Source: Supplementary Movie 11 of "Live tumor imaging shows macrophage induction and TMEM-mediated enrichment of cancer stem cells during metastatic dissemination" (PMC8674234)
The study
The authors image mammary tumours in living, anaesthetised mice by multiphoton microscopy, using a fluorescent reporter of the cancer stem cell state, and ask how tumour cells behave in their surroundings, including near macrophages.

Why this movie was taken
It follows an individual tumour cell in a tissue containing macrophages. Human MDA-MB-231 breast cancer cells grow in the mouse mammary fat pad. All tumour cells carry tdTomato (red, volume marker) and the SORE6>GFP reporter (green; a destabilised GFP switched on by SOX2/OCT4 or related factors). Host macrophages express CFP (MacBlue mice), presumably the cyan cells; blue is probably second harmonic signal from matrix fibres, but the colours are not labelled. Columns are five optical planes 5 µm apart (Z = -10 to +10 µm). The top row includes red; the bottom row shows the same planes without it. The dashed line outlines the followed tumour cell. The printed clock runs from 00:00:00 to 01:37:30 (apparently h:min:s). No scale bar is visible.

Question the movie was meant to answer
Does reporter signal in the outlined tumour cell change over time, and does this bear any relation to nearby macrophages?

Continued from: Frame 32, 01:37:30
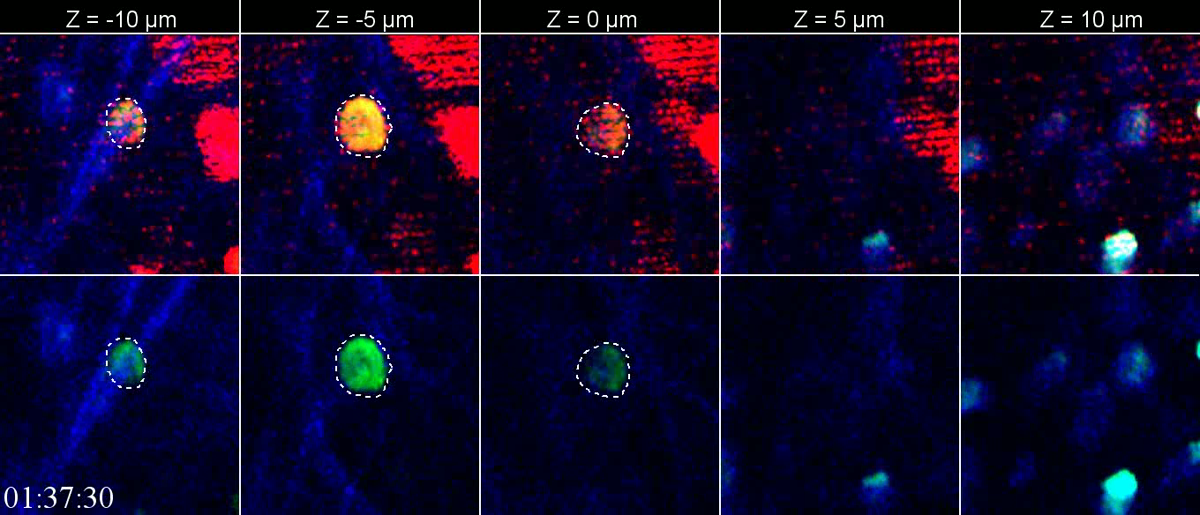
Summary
This tumour contains human cancer cells, mobile mouse macrophages and collagen-rich stroma. SORE6 reports activity of SOX2, OCT4 or related factors through a destabilised GFP, so a sustained rise needs production to exceed degradation.

At 00:00 the outlined cell carried dim tdTomato and near-background GFP, with a round CFP-bearing cell, presumably a macrophage, close by. The two appeared to abut by about 06:30 and stayed paired until about 29:15, while other CFP-bearing cells crawled past. GFP was a faint patch at 22:45 and clearer at 29:15, before the companion, if correctly followed, had flattened and separated at 32:30. GFP then filled the cell by 45:30 and rose, steepest between 01:11:30 and 01:18:00, before levelling off relative to tdTomato until 01:37:30. No CFP-bearing cell lay alongside for most of that time. A second macrophage briefly approached around 01:18:00; the rise had begun long before.

Meanwhile the tumour cell changed shape and came to lie in deeper planes, being lost from +5 µm and present at −10 µm by the end.

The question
Reporter signal does change: GFP goes from near background (00:00:00) through a faint patch (00:22:45) to clear signal (00:58:30, 01:18:00, 01:37:30). Displayed GFP relative to tdTomato, added over the cell, rises about ninefold by 01:18:00, then stays roughly level; display saturation makes this approximate. The large neighbouring tumour cells stay GFP-dark, so brighter imaging cannot explain it, and CFP spill cannot readily explain signal without an adjacent CFP-bearing cell.

The relation to macrophages is answered only partly. Prolonged apparent contact preceded most of the rise, fitting a macrophage trigger with a reporter delay. A CFP-bearing cell also lay over a large neighbour from about 45 min until about 01:31 without GFP appearing, so proximity, if it triggers, may not suffice in every cell or may need longer. One responding cell and no record before 00:00:00 leave coincidence or another cue possible. Absence of CFP is not absence of macrophages: in another MacBlue tumour model only about a tenth of tumour macrophages carried it [PMC4138162].

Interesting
First, the companion stayed mostly rounded beside the tumour cell for over 20 minutes while others patrolled. In mouse mammary tumours, motile macrophages are newly arrived monocytes that later become sessile [PMC5946803], so the two behaviours could mark different stages, though this companion left again. I am fairly sure of the proximity but not of contact. Finer optical sectioning with membrane labels, then blocking candidate adhesion or signalling molecules, would test it.

Second, the tumour cell came to lie nearer the plane of the collagen as GFP rose, so matrix contact could contribute. Large neighbouring tumour cells also gained signal in the deepest plane, and the one whose signal moved most clearly deeper did so late, so tissue or focus movement is a real alternative to active sinking. Tracking many cells relative to fibres would separate these before integrin inhibition is worth trying.

Third, tdTomato also brightened, in the outlined cell and in large neighbours, most in the deeper planes. That points to a shared imaging or depth effect, with compaction possibly adding to it, and GFP bleed-through cannot account for it in the GFP-dark neighbours. Whole-cell GFP/tdTomato ratios with unsaturated display and a minimal-promoter GFP control would distinguish specific SORE6 induction.

